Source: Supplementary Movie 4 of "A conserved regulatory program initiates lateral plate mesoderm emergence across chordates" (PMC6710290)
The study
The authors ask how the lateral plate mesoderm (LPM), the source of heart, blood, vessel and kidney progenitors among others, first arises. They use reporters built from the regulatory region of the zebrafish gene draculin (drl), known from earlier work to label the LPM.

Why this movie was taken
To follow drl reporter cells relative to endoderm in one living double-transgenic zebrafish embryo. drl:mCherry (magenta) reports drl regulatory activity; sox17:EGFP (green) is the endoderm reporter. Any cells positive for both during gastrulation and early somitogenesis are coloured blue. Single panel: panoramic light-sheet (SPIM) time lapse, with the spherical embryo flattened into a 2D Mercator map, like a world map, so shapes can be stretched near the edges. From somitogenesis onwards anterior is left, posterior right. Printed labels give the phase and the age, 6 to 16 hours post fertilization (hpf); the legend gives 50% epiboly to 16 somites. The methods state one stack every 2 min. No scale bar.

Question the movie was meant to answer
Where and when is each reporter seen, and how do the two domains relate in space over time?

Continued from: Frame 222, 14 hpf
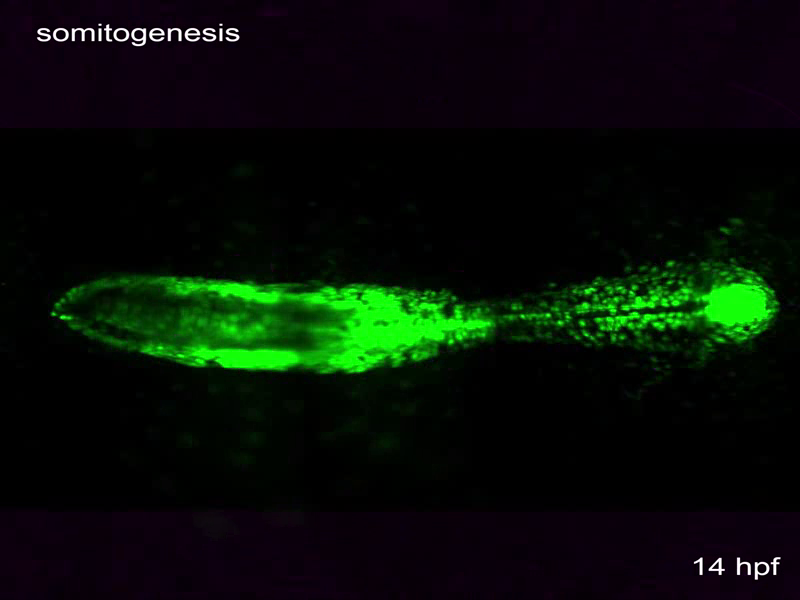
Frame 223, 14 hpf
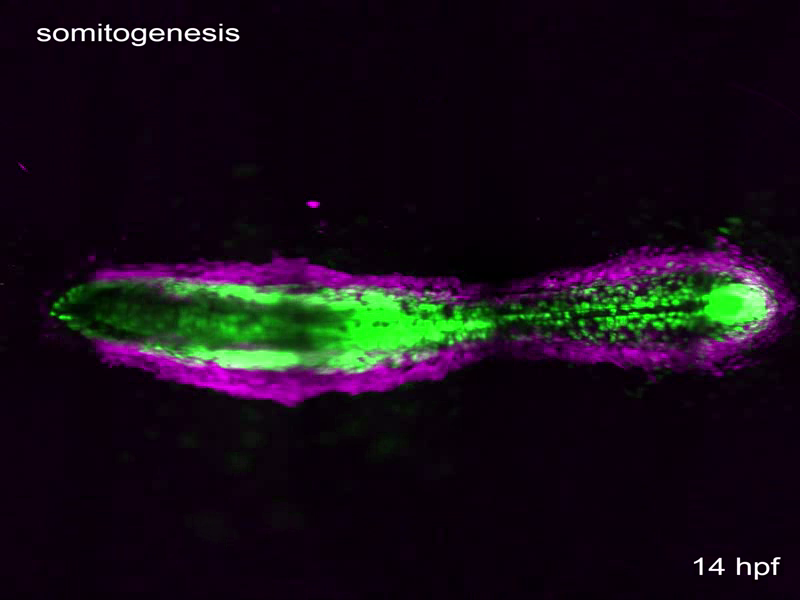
The embryo holds its form, and the LPM's drl:mCherry signal returns in the same pattern, confirming that its disappearance was a missing channel and not a switch in drl activity. The endoderm and forerunner mass have not visibly moved.

With both reporters back, the same endoderm can be compared with and without drl:mCherry. Added mCherry turns the lateral head strips pale, most strongly on the flank with the thicker rim, while the confluent medial trunk endoderm stays almost purely sox17:EGFP. This fits laterally placed endoderm keeping mCherry from its earlier drl activity, although LPM lying over or under the strips, or blur from the bright rim, could also contribute. The forerunner mass shows a similar split, with a mostly sox17:EGFP-only front and a pale rear bordered by the tail rim. At the head tip, sox17:EGFP cells reach beyond the clear LPM bands, so the two domains do not share an anterior limit.

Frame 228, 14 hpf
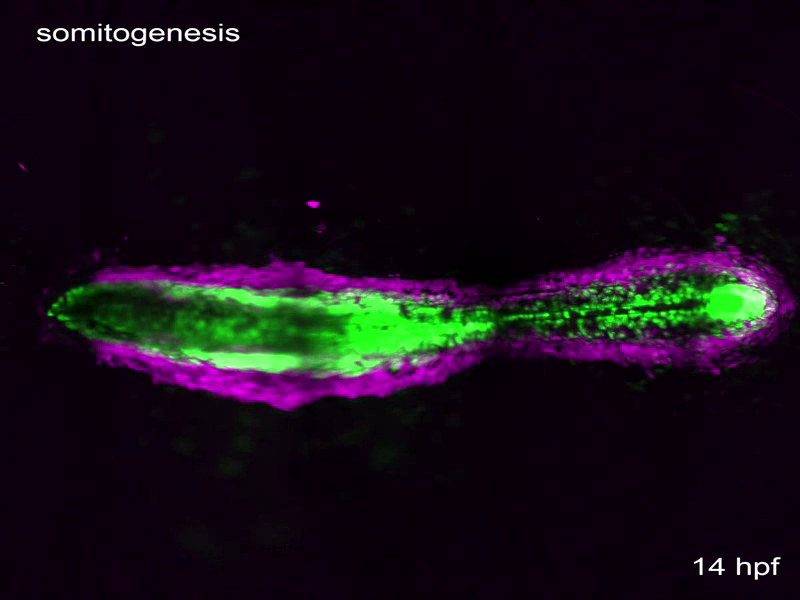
Gut endoderm continues to consolidate slowly along the trunk, while the overall layout of the germ layers holds. Gaps in the medial sox17:EGFP mass shrink and its tapering posterior end becomes smoother and slightly longer. Behind the trunk's waist, separate endoderm cells align into more continuous rows beside the midline stripe. This fits cells packing together as the axis narrows, although accumulating reporter could also hide small gaps.

The anterior LPM bulges slightly farther outward on its thicker flank, but the opposite rim edge shifts inward by a similar small amount. Such paired movement suggests that slight embryo rolling contributes, so it weakens one-sided LPM spreading as the explanation for the recent asymmetry. The pale lateral head strips keep their place inside the rim, with no visible mixing.

The head tip becomes slightly more pointed and extends forward, while the forerunner mass barely moves. Its saturated signal still leaves a lumen unresolved.

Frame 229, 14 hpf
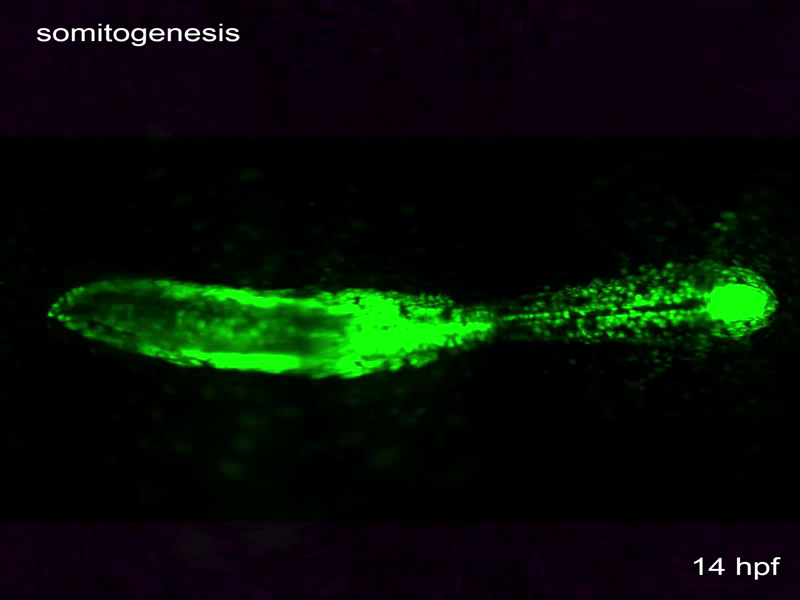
The embryo keeps its form, and the LPM has not lost drl activity: drl:mCherry vanishes along the whole rim at once, together with its background in a straight-edged band, so this is another missing channel. Stable mCherry could not be cleared from every cell between neighbouring time points, and the endoderm and forerunner mass have not visibly moved.

sox17:EGFP alone shows that the recent consolidation has not mixed the layers at the head and trunk. Endoderm still ends sharply where the LPM began, leaving the outward bulges of the rim essentially empty, so they are mostly drl-only cells. The pale lateral head strips are again strongly sox17:EGFP-positive, as before. Around the tail, separate endoderm cells still extend into LPM territory, and a thin fringe of them surrounds the saturated forerunner mass. Rim mesoderm overlying these cells could therefore explain some of the paleness at its rear, as could co-expression.

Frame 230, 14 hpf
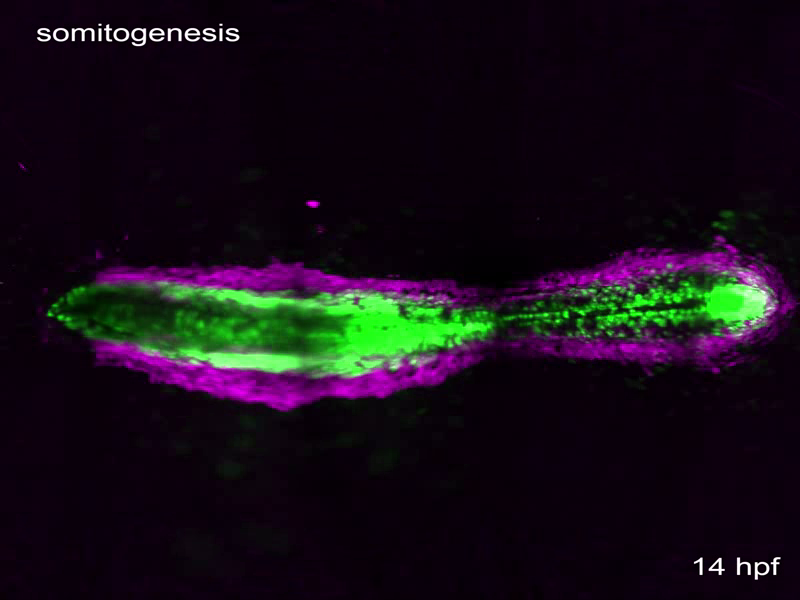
The embryo keeps its form, and the LPM's drl:mCherry returns along the whole rim in its earlier pattern, so this was again a missing channel and not a change in drl activity. Endoderm and the forerunner mass have not visibly moved.

The restored signal helps separate layering from co-expression. Near the lateral edge of the trunk endoderm, small gaps that lacked sox17:EGFP now contain drl:mCherry, whereas gaps in the medial mass stay dark. A faint mCherry fringe also runs along the inner edge of the pale head strip on the thicker flank, where sox17:EGFP is weak. LPM cells therefore probably reach over or under the outermost endoderm, and blur may add to the fringe. This strengthens layering as a partial cause of lateral paleness, without excluding mCherry kept by endoderm that once used drl. Medial endoderm and the front of the forerunner mass remain almost purely sox17:EGFP, so their lack of drl signal is consistent.

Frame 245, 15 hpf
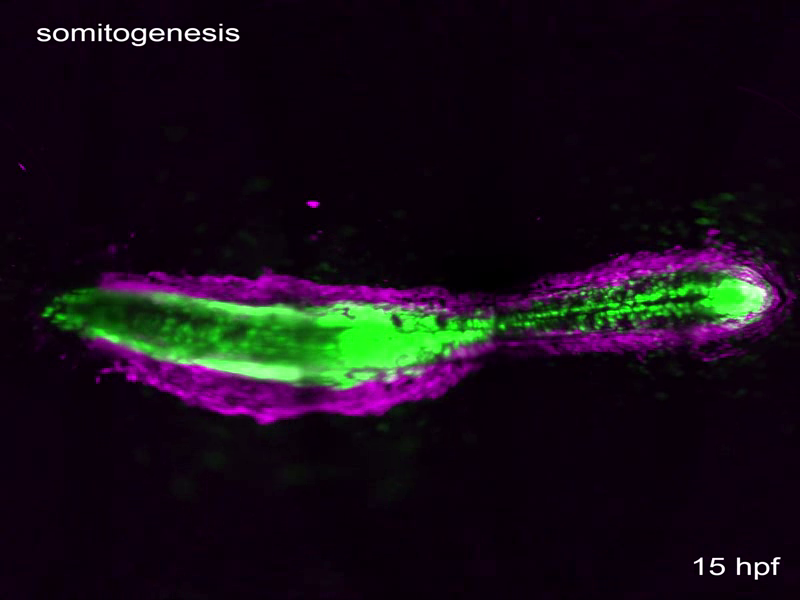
Endoderm keeps converging behind the trunk's waist, while the anterior germ layers mostly shift together. Rows of sox17:EGFP cells ahead of the forerunner mass draw closer to the midline, the dark stripe between them narrows, and the flanking LPM rim moves in on the thicker-flank side. Neighbouring tissue may carry these cells inward, but in other embryos trunk endoderm narrows at a steady rate through these hours and its cells are polarised by 16 somites, which suggests active movement too (PMC5450312). The tailbud hardly advances, whereas the head tip extends slightly.

Anteriorly, both LPM rims and both head endoderm strips move toward the thicker flank by similar amounts, which strengthens embryo rolling as the main explanation for the growing asymmetry. The rim's frayed anterior end on that flank moves away from the endoderm. Rolling probably accounts for part of this; LPM cells starting to spread over the yolk, as early myeloid cells do in other embryos, remain possible but unproven.

Along one lateral edge of the trunk endoderm, small gaps lacking both reporters enlarge, perhaps as cells pull into the gut primordium. No forerunner lumen is resolvable.

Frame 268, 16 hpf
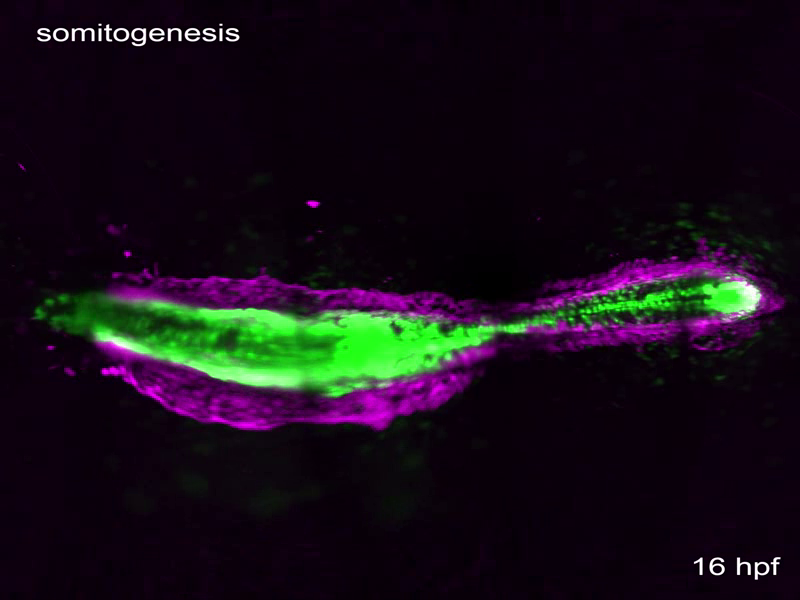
Endoderm is compacting into a narrow gut-forming column behind the trunk. The sox17:EGFP rows flanking the midline draw together steadily, closing most of the dark stripe just behind the waist, and the drl:mCherry rim narrows beside them. In other embryos endoderm cells begin leaving their single layer at the midline to build the gut rod at about 14.5 hpf (PMC5450312), so this timing fits. The forerunner-containing tail mass also becomes slimmer while barely advancing. Convergence probably continues, though the tail curving around the yolk could foreshorten it; no lumen is visible.

Anteriorly, drl:mCherry cells now extend beyond the LPM on both flanks, with short projections and separate spots on one side and a string that breaks into separate cells on the other. Rolling still explains the shared sideways drift of rim and endoderm, but not outward spread on both sides. This strengthens the idea of early myeloid cells leaving the anterior LPM over the yolk, although cell identity is unproven.

The head endoderm strips broaden. On the thicker flank, their rear part loses paleness, as rising sox17:EGFP or dilution of older mCherry would produce, while the front end gains drl:mCherry, perhaps because anterior LPM is moving over it. The LPM still borders the endoderm without wholesale mixing.

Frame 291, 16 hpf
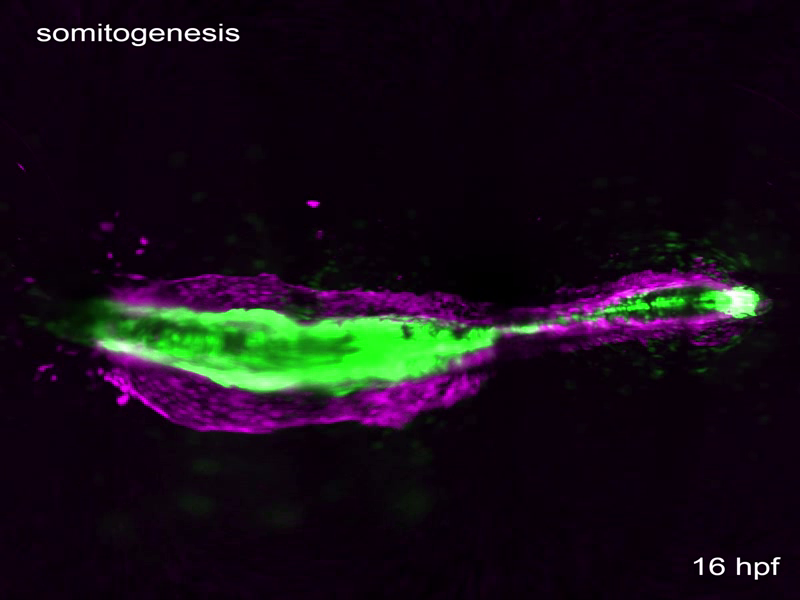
The anterior LPM is releasing rounded drl:mCherry cells over the yolk. On one flank, its short projections give way to several separate cells lying farther out; one of the leaders first shifts headward and then outward, so they roam instead of moving in a straight line. On the other, the cells that had already detached stay near the head tip, while the rim's front end swells into a clump with a rounded bud. This further supports early myeloid dispersal: in other embryos the anterior drl domain includes primitive macrophage precursors (PMC4560818), though identity remains unproven here. The anterior rim itself also broadens slightly on both flanks, which rolling alone cannot explain. LPM spreading or flattening is probable, and the layer still borders endoderm without wholesale mixing. Over the front of the head endoderm strips drl:mCherry keeps increasing, perhaps as anterior LPM overlaps them.

Behind the trunk, the sox17:EGFP rows merge into a thin strand, as expected for a gut rod forming by convergence. The tail mass shortens and its tip retreats by about 6°, so the tail probably curves out of view, exaggerating the narrowing. Added mCherry makes this mass paler, probably through layered mesoderm or co-expression; no lumen is resolved. The head tip's sox17:EGFP fades, perhaps because the growing head obscures it.

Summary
The embryo turns a marginal zone shared by mesoderm and endoderm progenitors into ordered germ layers. At 6 hpf only a compact sox17:EGFP cluster, probably dorsal forerunner cells, stands out. By 7 hpf, scattered endoderm appears and drl:mCherry emerges in patches that join, across the map's side edges, into one belt on the side away from the forerunners; some cells there carry both reporters. From other work, Nodal induces mesendoderm and BMP patterns its ventrolateral part, which could explain this arrangement.

By 8 hpf the belt is a drl:mCherry ring around a signal-free, probably ventral area. By 9–10 hpf, sox17:EGFP-only endoderm lies medially, double-positive cells flank it, and a drl:mCherry-only rim, probably LPM, lies outermost. The embryo also turned by roughly 35° near 9 hpf. Convergence and extension then narrow the layers largely without mixing, while the forerunner cluster moves tailward. Between 12 and 14 hpf, trunk endoderm becomes confluent, and sox17:EGFP cells of uncertain fate pack behind the forerunners into one posterior mass. By 16 hpf, endoderm behind the trunk forms a thin strand, while the anterior LPM broadens and drl:mCherry cells scatter over the yolk. Brief drl:mCherry losses at 13–14 hpf were missing channels.

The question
Partly answered. sox17:EGFP is visible first, at 6 hpf in the probable forerunners and by 7 hpf in dispersed endoderm; drl:mCherry emerges around 7 hpf in a continuous ventral and ventrolateral belt. Another embryo of the same study, carrying drl:EGFP, already shows drl cells during the 6 hpf period, so mCherry lag or background probably hides the true onset here. The domains initially interleave, with double-positive cells labelled from 7 hpf and coloured until 11 hpf. That colouring makes them look clearer than the reporters alone do. The 10 hpf frame shows their order best: medial sox17-only, lateral double-positive, outer drl-only. The 13–16 hpf frames show a drl:mCherry rim beside and around endoderm, with local overlap at the tail and lateral borders. The movie supports LPM emerging beside endoderm from a drl-active zone that includes some future endoderm. Reporter lag, lasting mCherry and layering leave exact onset, simultaneous activity and lineage unresolved.

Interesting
1. Endoderm may retain a record of its ventrolateral origin: double-positive cells stay lateral during convergence, and lateral head strips remain pale later. This could mean early drl history predicts pharyngeal rather than medial gut fate. Confidence is moderate for position, low for fate, because anterior LPM may also overlap the strips. Photoconvert single double-positive cells, or use drl-driven inducible Cre, and score descendants.

2. drl:mCherry cells leave the anterior LPM on both flanks at 15–16 hpf, while the rim broadens. The drl:EGFP embryo shows similar dispersal at 16 hpf. They are probably early myeloid cells, since the anterior drl domain includes macrophage precursors (PMC4560818); confidence is moderate. Combine the reporter with a pu.1 (spi1) or other early myeloid marker, track cells, and knock down pu.1.

3. sox17:EGFP cells gather behind the forerunner cluster at 12–13 hpf and then show rising drl:mCherry, while the forerunners stay nearly drl-negative. In other embryos a sox17:GFP cluster in this place mostly forms tail somites (PMC9869157), so here both reporters may mark tailbud mesoderm and not endoderm. Confidence is moderate for the packing, low for identity, because layering could add the mCherry. Image at lower exposure with membrane and apical markers, photoconvert the rear cells at 8 somites, and score somite, gut and LPM fates.

